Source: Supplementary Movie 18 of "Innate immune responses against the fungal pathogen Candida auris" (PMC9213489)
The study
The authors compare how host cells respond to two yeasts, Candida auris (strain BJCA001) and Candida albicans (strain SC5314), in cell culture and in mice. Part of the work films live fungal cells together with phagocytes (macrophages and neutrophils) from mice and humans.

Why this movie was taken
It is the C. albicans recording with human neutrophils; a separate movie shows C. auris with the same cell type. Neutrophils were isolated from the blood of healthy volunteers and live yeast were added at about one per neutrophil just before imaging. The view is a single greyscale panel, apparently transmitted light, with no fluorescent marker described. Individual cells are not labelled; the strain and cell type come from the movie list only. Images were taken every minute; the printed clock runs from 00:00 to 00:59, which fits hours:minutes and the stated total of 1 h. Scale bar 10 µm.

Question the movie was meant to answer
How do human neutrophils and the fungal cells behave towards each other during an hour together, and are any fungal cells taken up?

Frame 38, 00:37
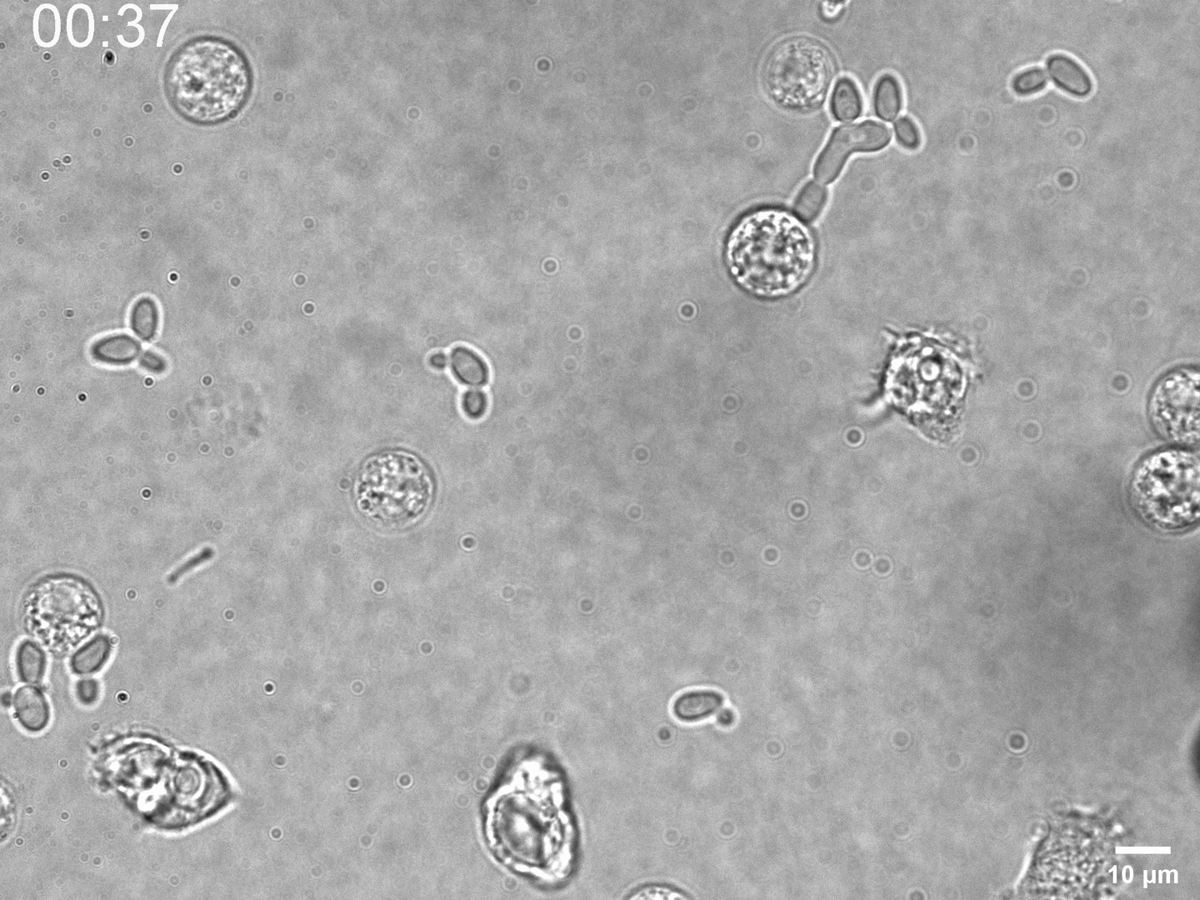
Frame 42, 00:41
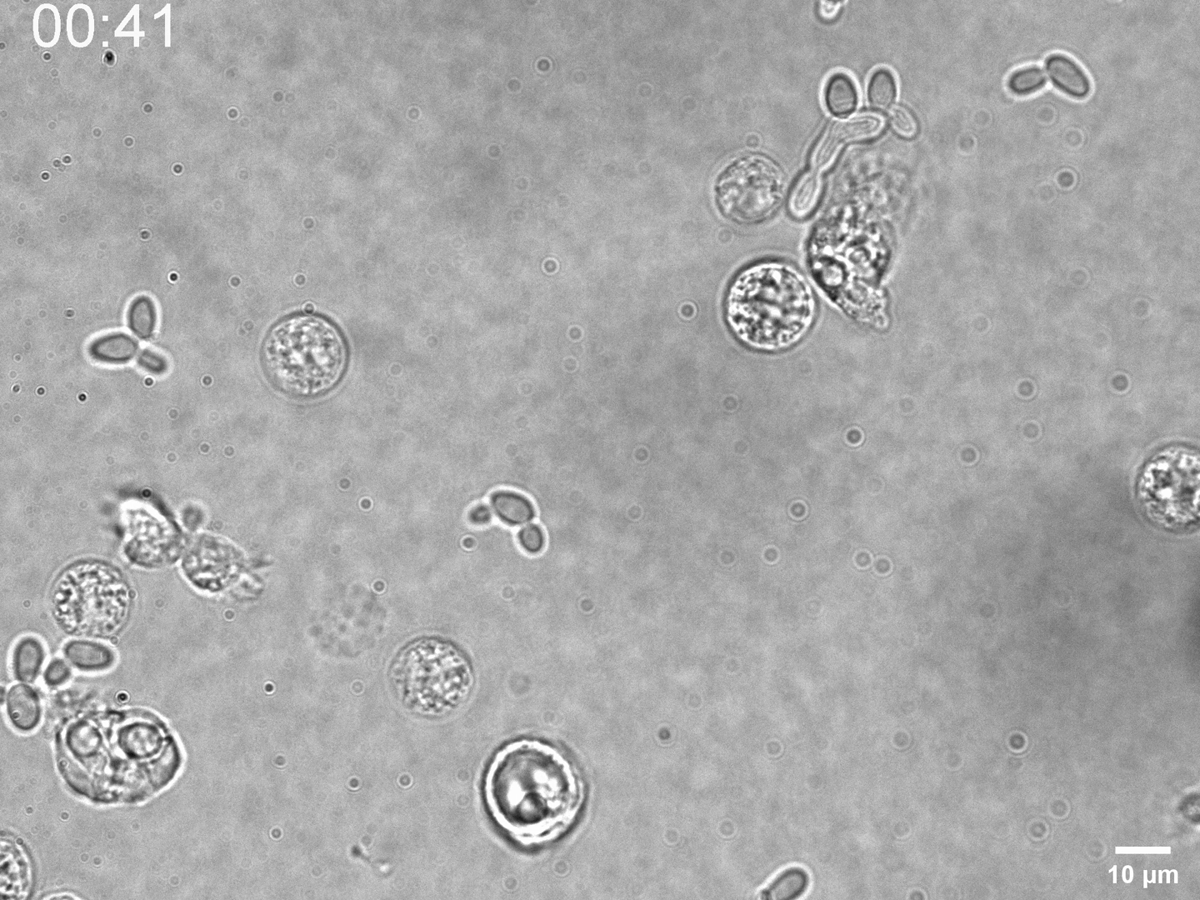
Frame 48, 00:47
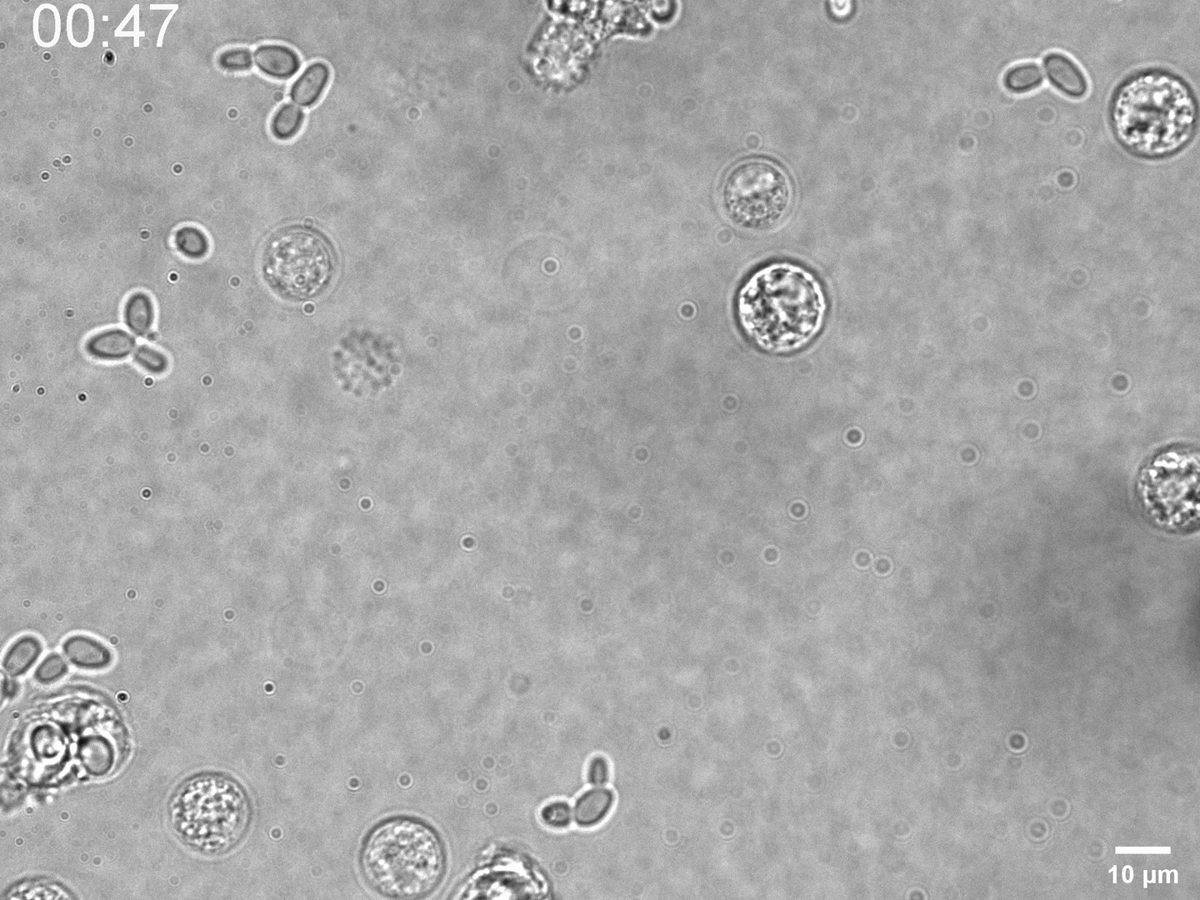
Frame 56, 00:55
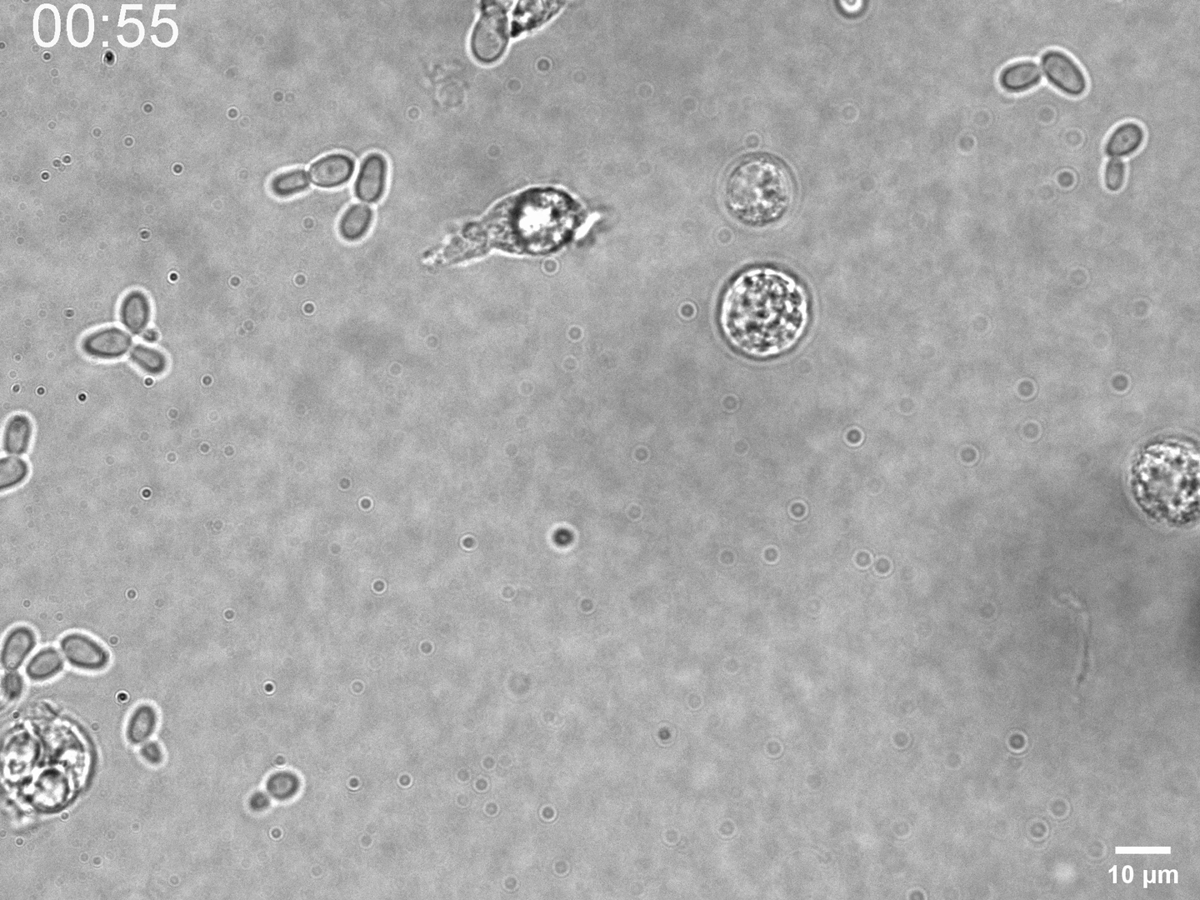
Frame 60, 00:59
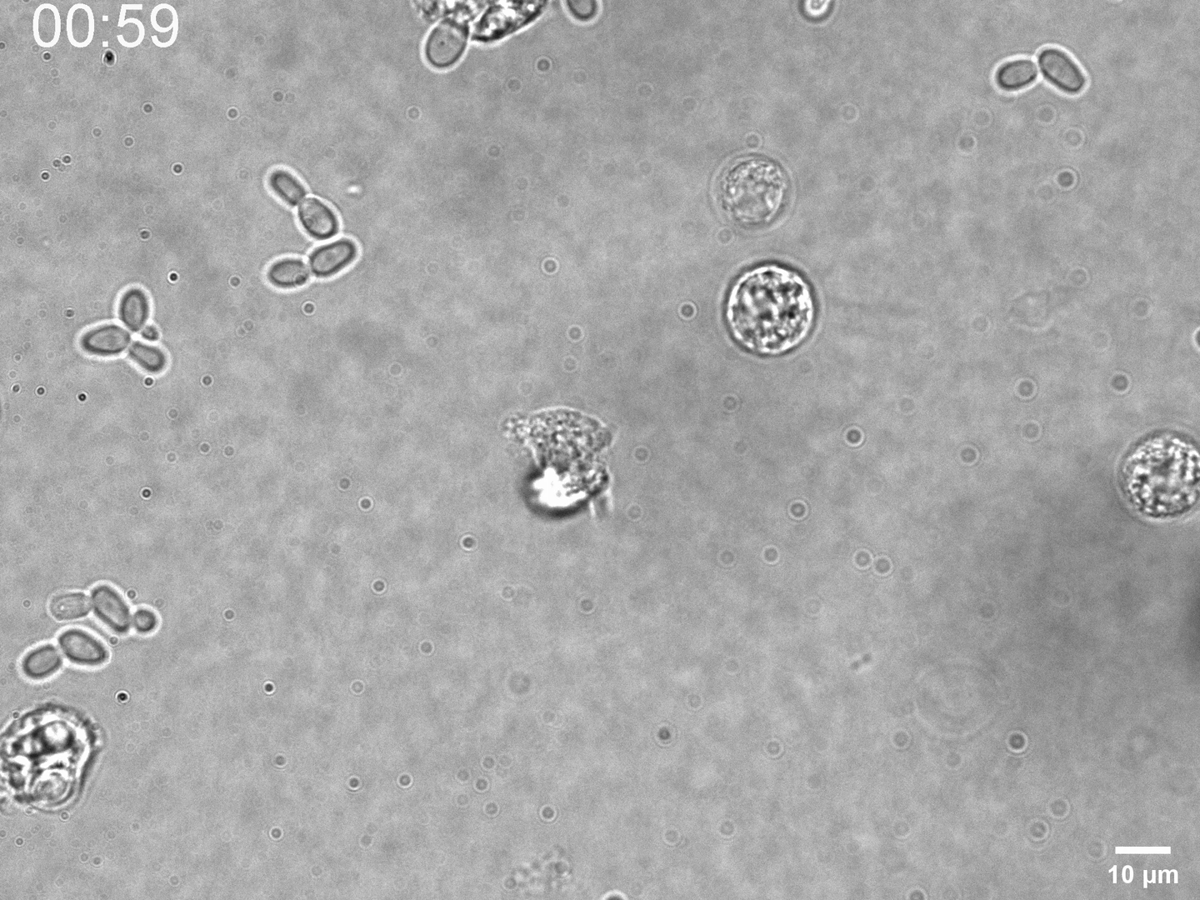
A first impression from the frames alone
A presumed engulfed yeast is almost exposed and then covered again. Seen: at 00:48 an oval compartment bulges, and at 00:49 a smooth oval about 7 µm across with a yeast-like wall and halo sits almost outside the granular body. By 00:50 the cell has stretched and a similar oval lies in one end, and by 00:52 the cell is round with no yeast left beside it. Two compartments had been visible there since 00:38. Inference: this could be an unsealed phagosome, an aborted expulsion with recapture, or a yeast still wrapped in thin membrane. The reversal within a few minutes in a neutrophil is the unusual part.

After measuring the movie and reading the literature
Swallowed yeast bulges out, then is re-covered
In one human neutrophil, a yeast-sized body bulged almost completely out of the cell and was covered again by the next one-minute frame, but the film cannot show whether it was bare or still wrapped in a thin membrane.

Exposure of the yeast, the central inference, was not tested: the film has no outside-only stain or membrane marker. What follows is one event in one neutrophil, the only carrier followed in every frame.

A neutrophil at the lower left takes up a free budded yeast pair between frames 30 and 32. From frame 38 the cell in that corner holds two round compartments. In frame 48 one is an oval inside the cell, with the cell's outline clearly beyond it. In frame 49 it bulges; in frame 50 it stands almost wholly outside; in frame 51 a similar oval lies inside one pole of the stretched cell, which then rounds up with nothing left beside it. The first reader's description holds.

The fitted centre moves 3-5 µm per minute from inside to outside, and the oval measures about 8.3 x 6.5 µm against 8.8-9.0 x 5.6-6.4 µm for three neighbouring free yeasts. On its free side frame 50 shows one rim and one halo, as free yeasts do. The background is steady to 0.1 px, and a drifting yeast is unlikely.

Several results count against a bare yeast. Its core is paler and its rim sharper than in any free yeast fitted, and this was already so inside the cell. It is rounder. The pair went in joined, but the oval appears single. A membrane tight on the wall would be invisible here, and a Movie 17 carrier holds a rounded body at its tip under a thin envelope. I therefore give transient exposure 45% and a wrapped yeast in a bulge 42%. Unsealed phagosome and aborted expulsion cannot be separated, and no cause was tested.

No repeat was seen in three other neutrophil movies, but sampling every few frames could miss a one-minute event.

The paper counts uptake only; keyword searches found no expulsion, and the Supplementary Fig. 6g stills miss the event. That panel shows Movie 18's last field as C. auris and Movie 17's germ-tube field as C. albicans, so the movie list conflicts with the figure and this yeast is probably C. auris.

Mouse neutrophils are known to expel Cryptococcus within a minute (PMC6734394), and macrophages can expel or partly engulf C. albicans (PMC3430864). Re-covering by the same human neutrophil is what would be left as new, and only if exposure were shown.

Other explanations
1. Yeast still wrapped in a tight membrane and pushed into a bulge by a contracting cell, never exposed: about 42%, nearly equal. For: paler core and sharp rim already present while inside (frame 48); a smooth lobe pushed out in frame 33 by the cell that had just fed; a carrier at the left edge of Movie 17 holds a rounded body at its tip under a thin envelope. Against: no collar or second contour on the free side in frame 50.
2. Fluid vacuole or bleb: about 8%. For: paler core, rounder shape. Against: yeast size, steady ellipse and strong rim over 4 frames.
3. A different free yeast drifting in and then swallowed: about 5%. For: free yeasts drift past in frames 56-59; cell cut by the edge. Against: smooth track from inside; no unattached yeast beside the cell in frames 47-49 or 51-52.
4. Focus change or splice: under 1%.

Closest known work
Nearest, PMC6734394 (passages read): filmed non-lytic exocytosis of Cryptococcus neoformans from mouse neutrophils, two yeasts out within 1 min. Same: neutrophil, yeast, about a minute. Differs: complete expulsion, with fluorescence and 3D proof, other fungus, mouse cells. Left as new, if exposure is real: the same human neutrophil re-covers a Candida yeast.
PMC3430864 (read): expulsion of hyphal C. albicans from J774.1 macrophages (<1%, about 40 min); partial engulfment, retraction, later engulfment by another macrophage.
PMC3809565 (passages): live C. albicans with human PMNs; mentions expulsion from macrophages only in the passages read.
PMC6106086 (passages): C. auris with human neutrophils at 60 s; no expulsion in the passages read.
Not opened, abstract openings only: PMC6746390 (conidia shuttled from neutrophils to macrophages), PMC9302974 (Cryptococcus passed between macrophages).

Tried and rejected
Automatic yeast segmentation picked up clock digits and was discarded; ellipse fits at hand-picked centres replaced it, and the bud fit missed. Core brightness as a yeast-versus-vacuole test went against a bare yeast but was undecided, being pale inside the cell too. Lack of a second contour in frame 50 was rejected as proof of exposure. The top cell's protruding oval was rejected as a repeat: it had been handling a yeast cluster, and no inside-outside-inside sequence was followed. Movie 17 left-edge carrier: no exit and return; its thin envelope favours the wrapped rival. Drift and splice: negative.

